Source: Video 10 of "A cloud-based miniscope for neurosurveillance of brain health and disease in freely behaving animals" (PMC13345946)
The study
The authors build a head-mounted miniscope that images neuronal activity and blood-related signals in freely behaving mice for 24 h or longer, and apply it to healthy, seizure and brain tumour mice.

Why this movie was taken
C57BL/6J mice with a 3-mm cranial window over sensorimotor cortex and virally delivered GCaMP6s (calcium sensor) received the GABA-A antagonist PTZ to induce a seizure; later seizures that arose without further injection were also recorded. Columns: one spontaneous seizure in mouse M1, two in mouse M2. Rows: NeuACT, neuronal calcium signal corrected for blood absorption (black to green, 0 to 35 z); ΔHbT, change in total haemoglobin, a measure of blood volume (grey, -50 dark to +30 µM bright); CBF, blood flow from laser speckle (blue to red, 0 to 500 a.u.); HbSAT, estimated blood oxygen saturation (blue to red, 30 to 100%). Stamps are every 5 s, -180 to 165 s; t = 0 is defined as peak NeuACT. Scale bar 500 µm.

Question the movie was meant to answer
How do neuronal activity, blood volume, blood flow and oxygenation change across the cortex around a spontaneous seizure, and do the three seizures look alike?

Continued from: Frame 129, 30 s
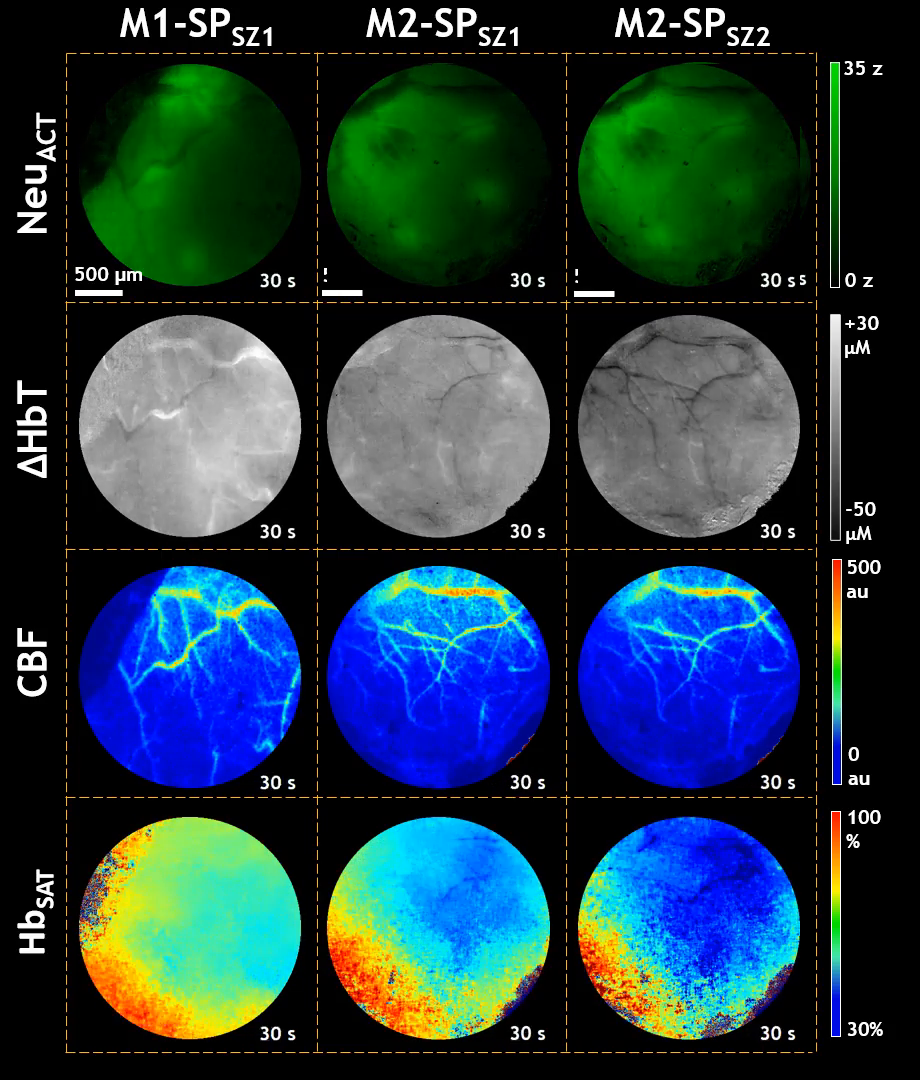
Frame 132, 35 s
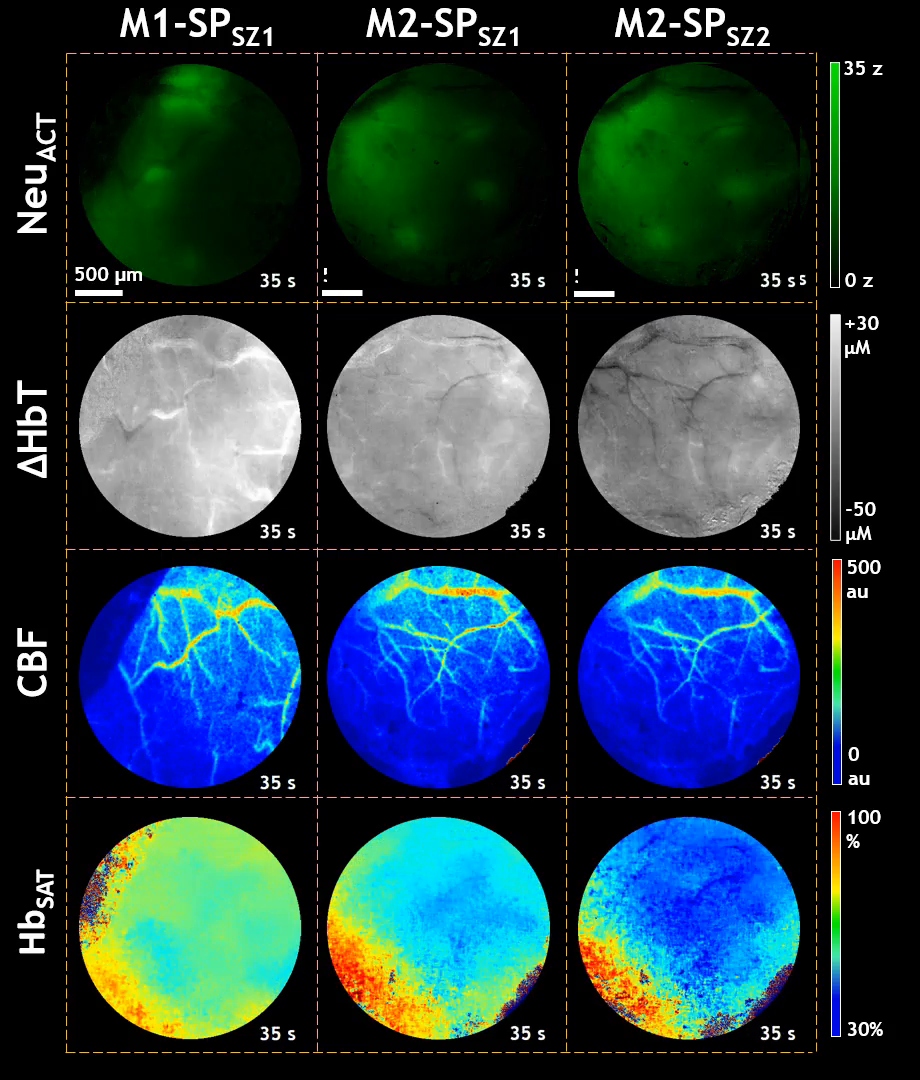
M1's cortex now gains delivery as well as blood volume, a true post-seizure hyperaemia: flow rises to about 1.6 times its level before the seizure, in parenchyma around the upper vessels and along the side depleted first. That side fills well beyond reference, and the previously drained stretch of the branching vessel refills. Saturation there reaches about 63%, consistent with arteriolar dilation, probably driven by accumulated metabolites, while NeuACT falls toward baseline.

Lower M1 does the opposite: its high saturation slides toward the rest of the cortex, with one patch near 56%, as NeuACT fades and blood returns. Reduced demand should have raised oxygen, so the earlier 75-85% values probably included an estimation error tied to low blood content or fluorescence crosstalk.

M2's neurons quieten similarly in both seizures, leaving small bright patches. After the first, tissue regains reference blood volume and flow is about 1.5 times its earlier level, so this cortex is hyperaemic too, yet upper saturation is only about 53%. After the second, refilling continues from a deeper deficit, flow is just above its earlier level and upper saturation stays near 44%, so the vascular lag persists.

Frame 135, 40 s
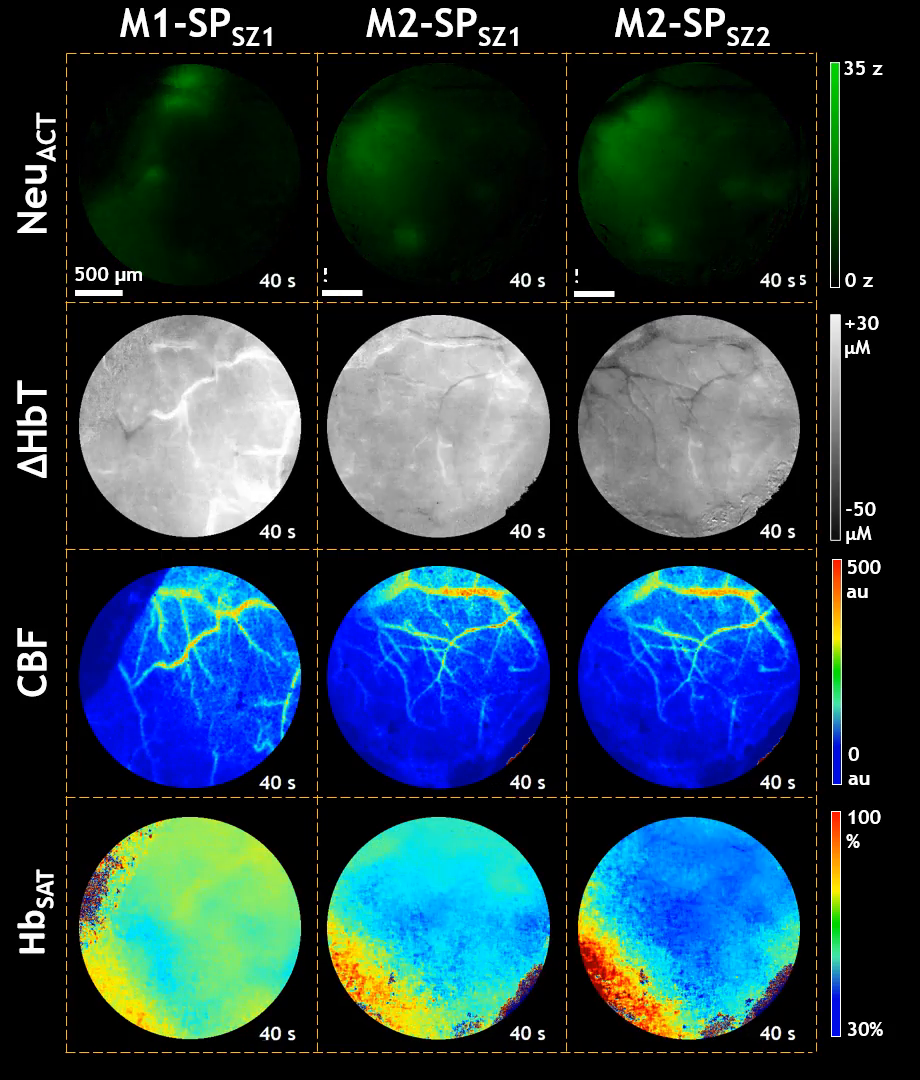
All three cortices continue recovering. M1's tissue goes on gaining blood, about 5 µM in this step and most on the side depleted first, while its branching vessel fills along most of its length. Flow eases slightly, so delivery may be levelling off while the dilated bed still fills. Saturation is about 60-65% in the upper cortex, and a faint, better-oxygenated track follows that vessel, suggesting that it is a dilated artery. A lower patch stays near 54% although NeuACT there is fading, which keeps a small late local deficit possible.

After M2's first seizure, tissue gains blood past reference, one edge of the large vessel and a short distal segment of the central vessel fill, and upper saturation stays about 53%, without faster flow; dilation or venous pooling could do this. After the second, drained vessels keep refilling, flow rises to about 20% above its earlier level and upper saturation climbs from about 44% to 47%, so oxygen recovery has begun, but later. NeuACT dims in both, persisting longest on the side opposite the first depletion. The patch that was weakest at the seizure's peak is now brighter than its surroundings, having stayed nearly level while they fell, which argues against low GCaMP6s expression as its cause.

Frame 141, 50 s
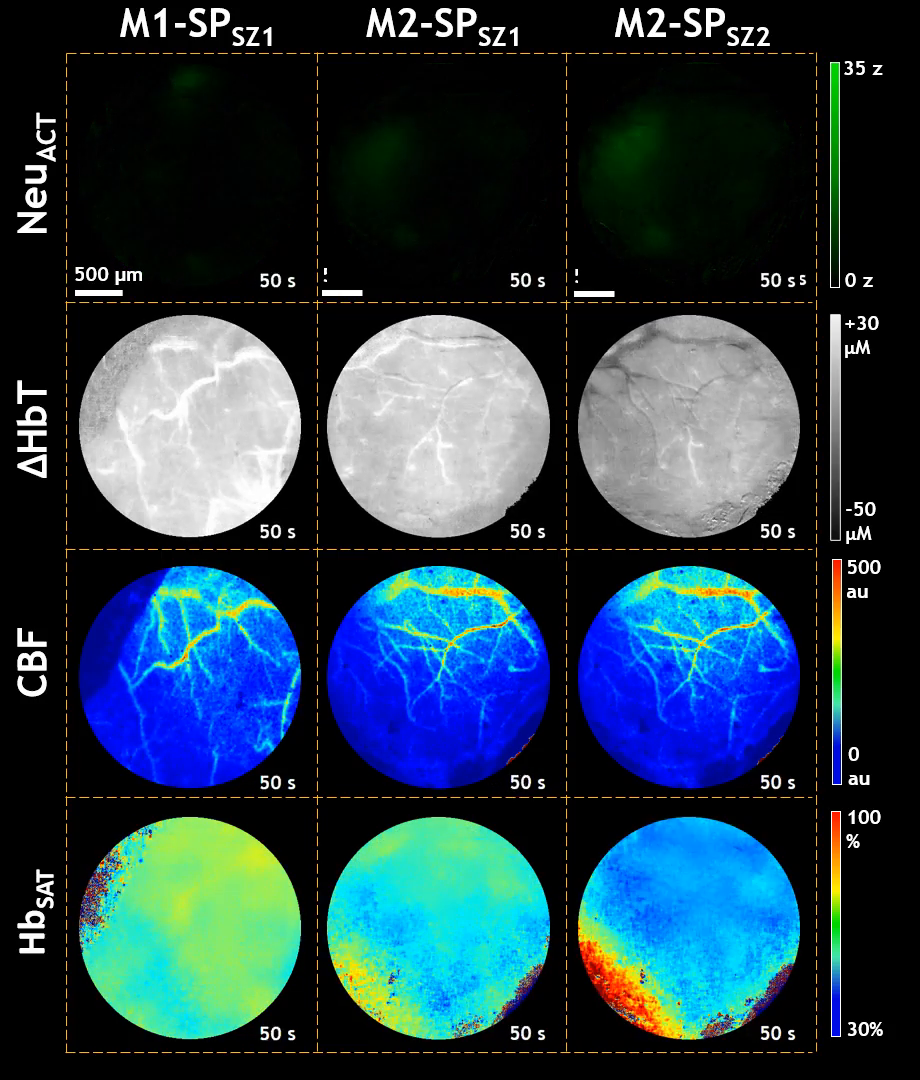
The seizure is nearly over, and M2 now dilates after both seizures. NeuACT drops to near baseline in M1, apart from one small patch, and to a faint residue in M2, more after the second seizure. In M2's first recording, the short distal segment of the central vessel brightens beyond reference by 45 s, then neighbouring branches and part of the stem fill by 50 s. The second recording shows a smaller version, with the large vessel returning only to about reference. Distal dilation probably conducts upstream, as shown for pial arteries in awake mice (PMC7481125). Flow reaches about 1.5 times its earlier level in both recordings, so delivery is raised, yet upper saturation is only about 55% after the first seizure and 49% after the second; recovery metabolism could be using the extra oxygen.

M1's hyperaemia extends into a side branch along the region depleted first, without faster flow. Its high-saturation lower margin falls below 60% as blood refills there. M2's second recording separates the explanations: its lower margin stays near 80% although NeuACT has almost gone and blood volume is still below reference. Fluorescence crosstalk therefore explains these margins poorly; low blood content or weak signal may bias them.

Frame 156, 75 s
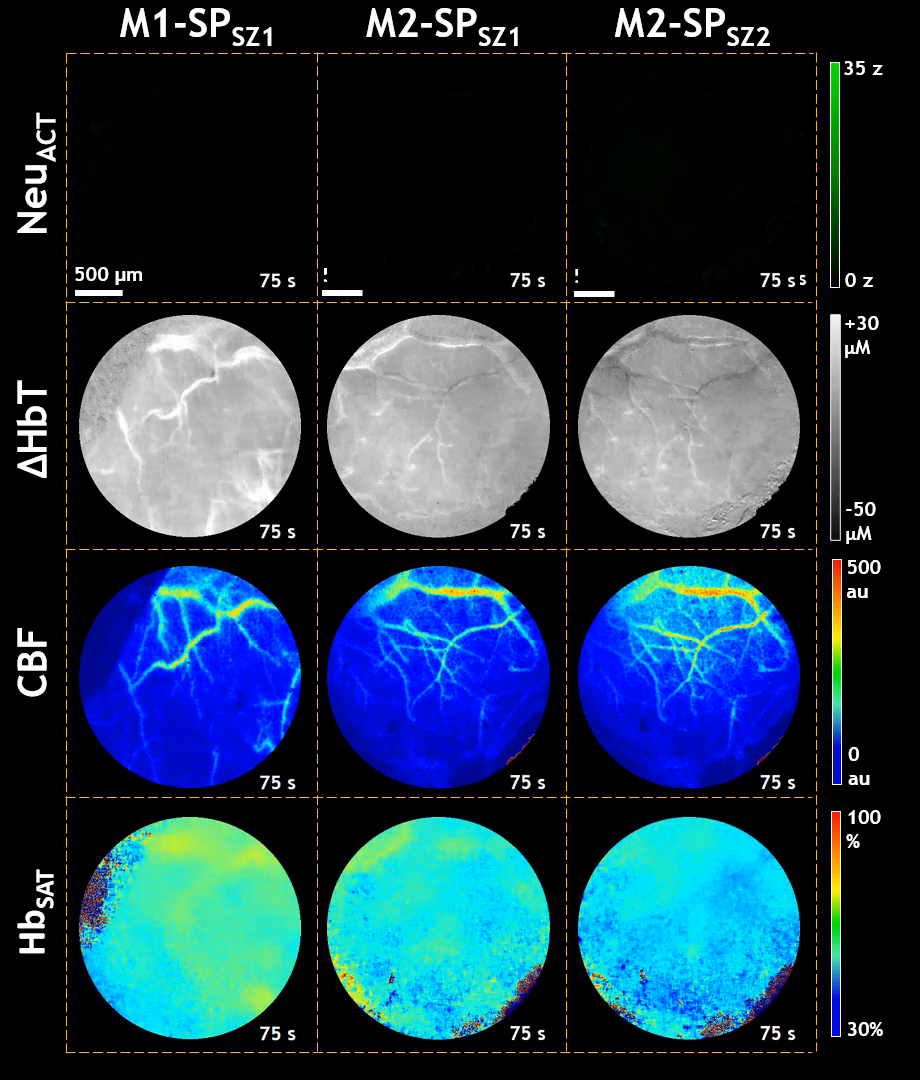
All three cortices are now quiet, to judge from calcium, and their vessels are leaving the post-seizure overshoot. NeuACT reaches baseline by about 60 s in M1 and M2's first recording, while a faint residue lingers after M2's second seizure. M1's tissue reaches its greatest blood volume near 55 s, then sheds blood; parenchymal flow falls and saturation slips to about 60%, but its surface vessels stay engorged, so dilation is outlasting the hyperaemia.

M2's two recordings converge in oxygen, at about 53-55%. After the first seizure, flow is greatest near 55 s, then drops in both vessels and tissue; the central vessel's stem narrows back below reference while its distal branches keep some blood, so the dilation was brief. After the second, the tissue at last overshoots reference, by about 7 µM at 60 s, the large vessel refills, and flow, also greatest near 55 s, is better maintained. The later volume overshoot is also the smaller one.

With firing low, falling flow may be reduced demand; early postictal vasoconstriction, known in rodents, is also possible, but flow still above its earlier level and saturation above 50% do not yet show severe hypoxia.

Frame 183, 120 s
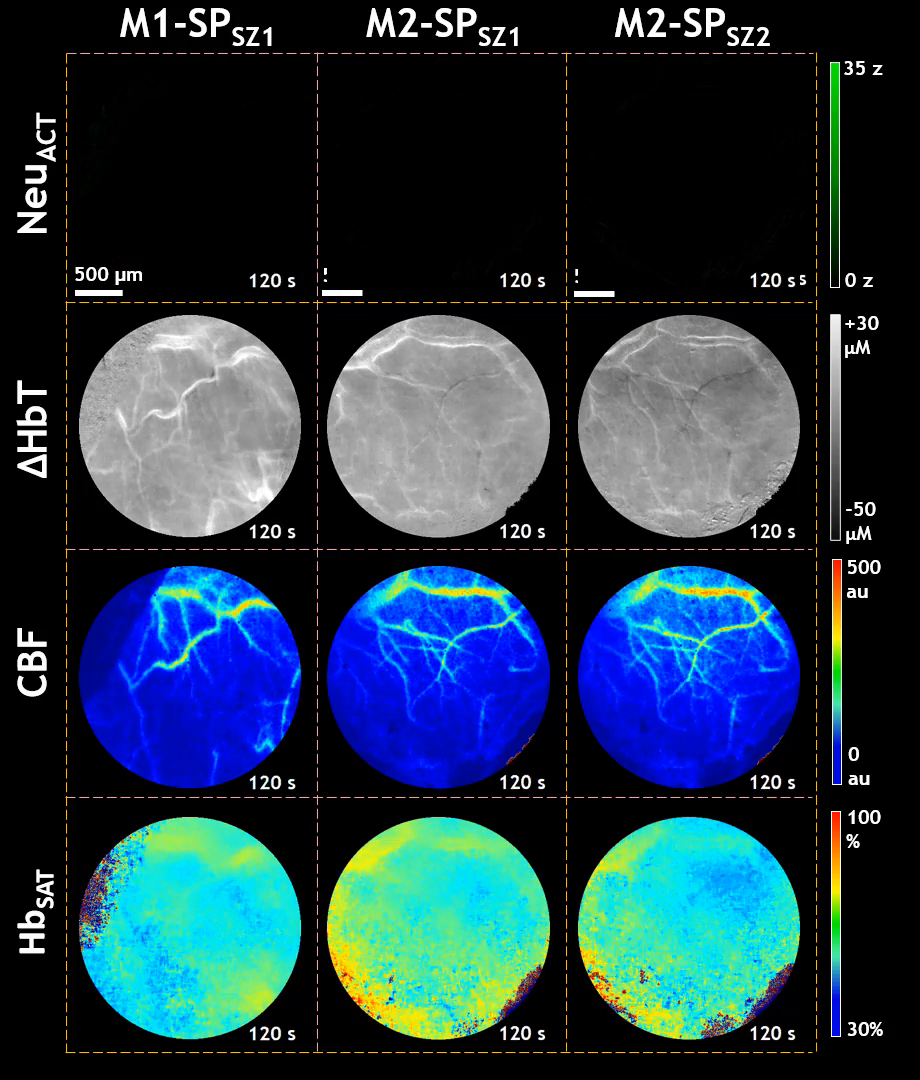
The neurons stay quiet in all three cortices, and even the faint NeuACT residue after M2's second seizure is gone, so the remaining changes are mainly vascular. M2's convergence proved temporary. After the second seizure, flow falls in vessels and tissue to about 15% below its earlier level by 90-100 s, blood volume declines and saturation sinks to about 48%. Flow and oxygen then recover, reaching about 20% above that level and 55-58% by 120 s, with a poorer patch beside the central vessel. Since firing does not rise, reduced delivery is the likelier cause: brief postictal constriction, or a breathing or arousal change. The rapid reversal argues against sustained vasoconstriction within this window.

After the first seizure, flow also dips by about 90 s and recovers, but M2's saturation climbs to about 60%. Its distal central branches lose their extra blood while the large vessel holds its own, as if arteries regain tone while veins stay full.

M1's tissue sheds more blood and its surface vessels slim but remain engorged. Saturation dips to about 54%, recovers to 62% and dips again, in step with flow swings of about 35%, so delivery still sets oxygen here, as in its preseizure swings.

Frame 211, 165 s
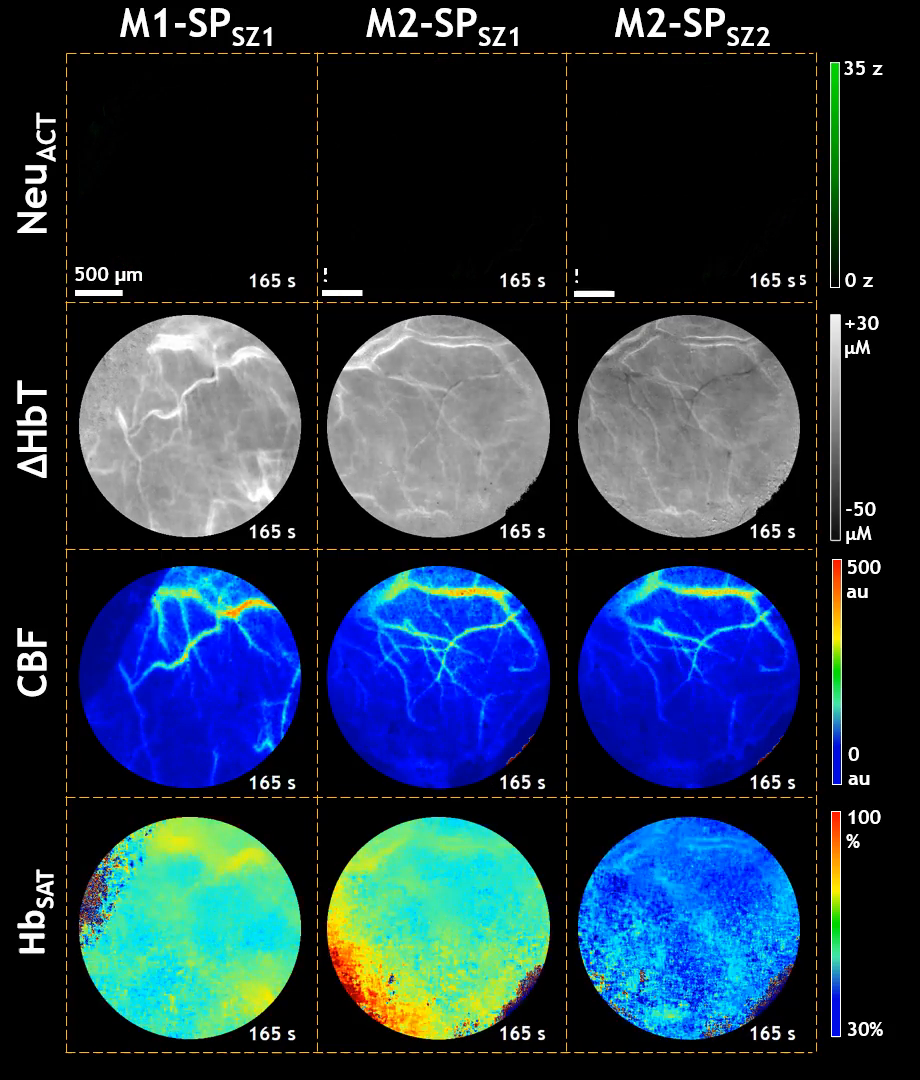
M2's cortex slides into a late fall in oxygen after its second seizure, with no return of neuronal firing. Saturation falls from about 58% at 125 s to 51% by 145 s, then to about 47% at 165 s, lowest in patches of the upper cortex. Blood volume also declines, including along the central vessel. Flow dips with saturation to its earlier level at 140 s, rises modestly at 150-155 s, then drops about a quarter below that level in both vessels and tissue at the end. Saturation hardly gains from the brief rise in flow, so flow alone does not explain it; lower arterial oxygen from altered breathing, or continuing metabolic demand, could contribute. Arteriolar constriction probably deepens it. This weakens my 120 s argument against sustained vasoconstriction: the recovery then may have been only a pause, and delayed postictal hypoxia, which lasts over an hour in rodents (PMC5154758), is plausible but not established by one last dip.

After M2's first seizure, flow dips and recovers, with most tissue still near 55-65% saturation; the much higher lower-margin values are unreliable. M1's saturation keeps swinging between about 55% and 64% with its flow, while its surface vessels remain engorged. The seizures share field-wide firing and vascular withdrawal, but their recoveries differ, even within one mouse.

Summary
In healthy cortex, firing dilates arterioles, so oxygen supply usually outpaces demand. After earlier PTZ exposure, these cortices probably stayed hyperexcitable and seized again without another dose. From -180 to about -40 s, neuronal calcium stayed low, while saturation swung with flow, most in M1, often without matching firing. By -25 s broad excitation was emerging, and by -20 s all three fields were firing intensely, with flow about 1.6-1.8 times its earlier level. From -15 s, tissue on one side lost blood, and the depletion crossed each window in about 15 s; by 0 s flow was 10-20% below its earlier level, blood volume about 17-22 µM below reference and much tissue oxygen-poor while NeuACT was maximal. This suggests constriction overriding functional dilation. NeuACT then faded from the same side, reaching or nearing baseline by 50-60 s. Flow overshot in all three, first in M1 and M2's first seizure (35 s), later in M2's second (50-55 s). By 165 s, M2's cortex was again poorer in oxygen after its second seizure, without renewed firing.

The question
The movie answers this partly. All three seizures share a sequence: rising activity with increased supply (-25 s), field-wide firing, a sweep of blood loss and falling oxygenation around peak activity (-15 to 0 s), neuronal quieting and refilling from the same side, then a flow overshoot. They differ in early blood-volume gain, in M1 about twice M2's, and in recovery: after M2's second seizure, refilling is slower, the blood-volume overshoot smaller and saturation lower, and only that recording ends broadly desaturated, at about 47%. Two mice cannot establish how general this is. NeuACT saturates the display in M1, incomplete blood correction may distort it in M2, and high saturation at the lower margins is unreliable.

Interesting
1. Blood depletion moves across each cortex from -15 to 0 s at roughly 8 mm/min in M1 and 11 in M2; refilling and neuronal quieting follow from the same side, calcium falling about half a minute after local blood loss. The same side also leads in both mice's drug-induced seizures. Spreading depolarization, usually 2-9 mm/min (PMC5602748) and triggered by PTZ seizures in rats (PMC13607438), could explain this; seizure-driven constriction (PMC7566700) is the alternative. Travel is fairly certain; the cause is not. Faster imaging with DC-potential electrodes or potassium sensors could test it.

2. M2's two seizures, about 4.5 h apart, have similar calcium time courses but different vascular recoveries (25-45 and 165 s). Initial vascular state, persistent constriction or altered breathing could contribute. The difference is clear, its cause uncertain. Tissue oxygen electrodes, breathing and arterial oxygen monitoring, and blockers of COX-2 or L-type calcium channels, which reduce postictal hypoxia in rodents (PMC5154758), could separate these.

3. One patch in M2 starts with its surroundings, stays at less than half their NeuACT at 0 s, yet outlasts them at 40 s, in both seizures; a similar dark patch appears in its drug-induced seizure. This argues against low GCaMP6s expression; stable local inhibition, indicator saturation or correction error remain. Recurrence is fairly certain; the meaning is open. Local electrodes, a calcium-insensitive fluorophore and histology could test it.

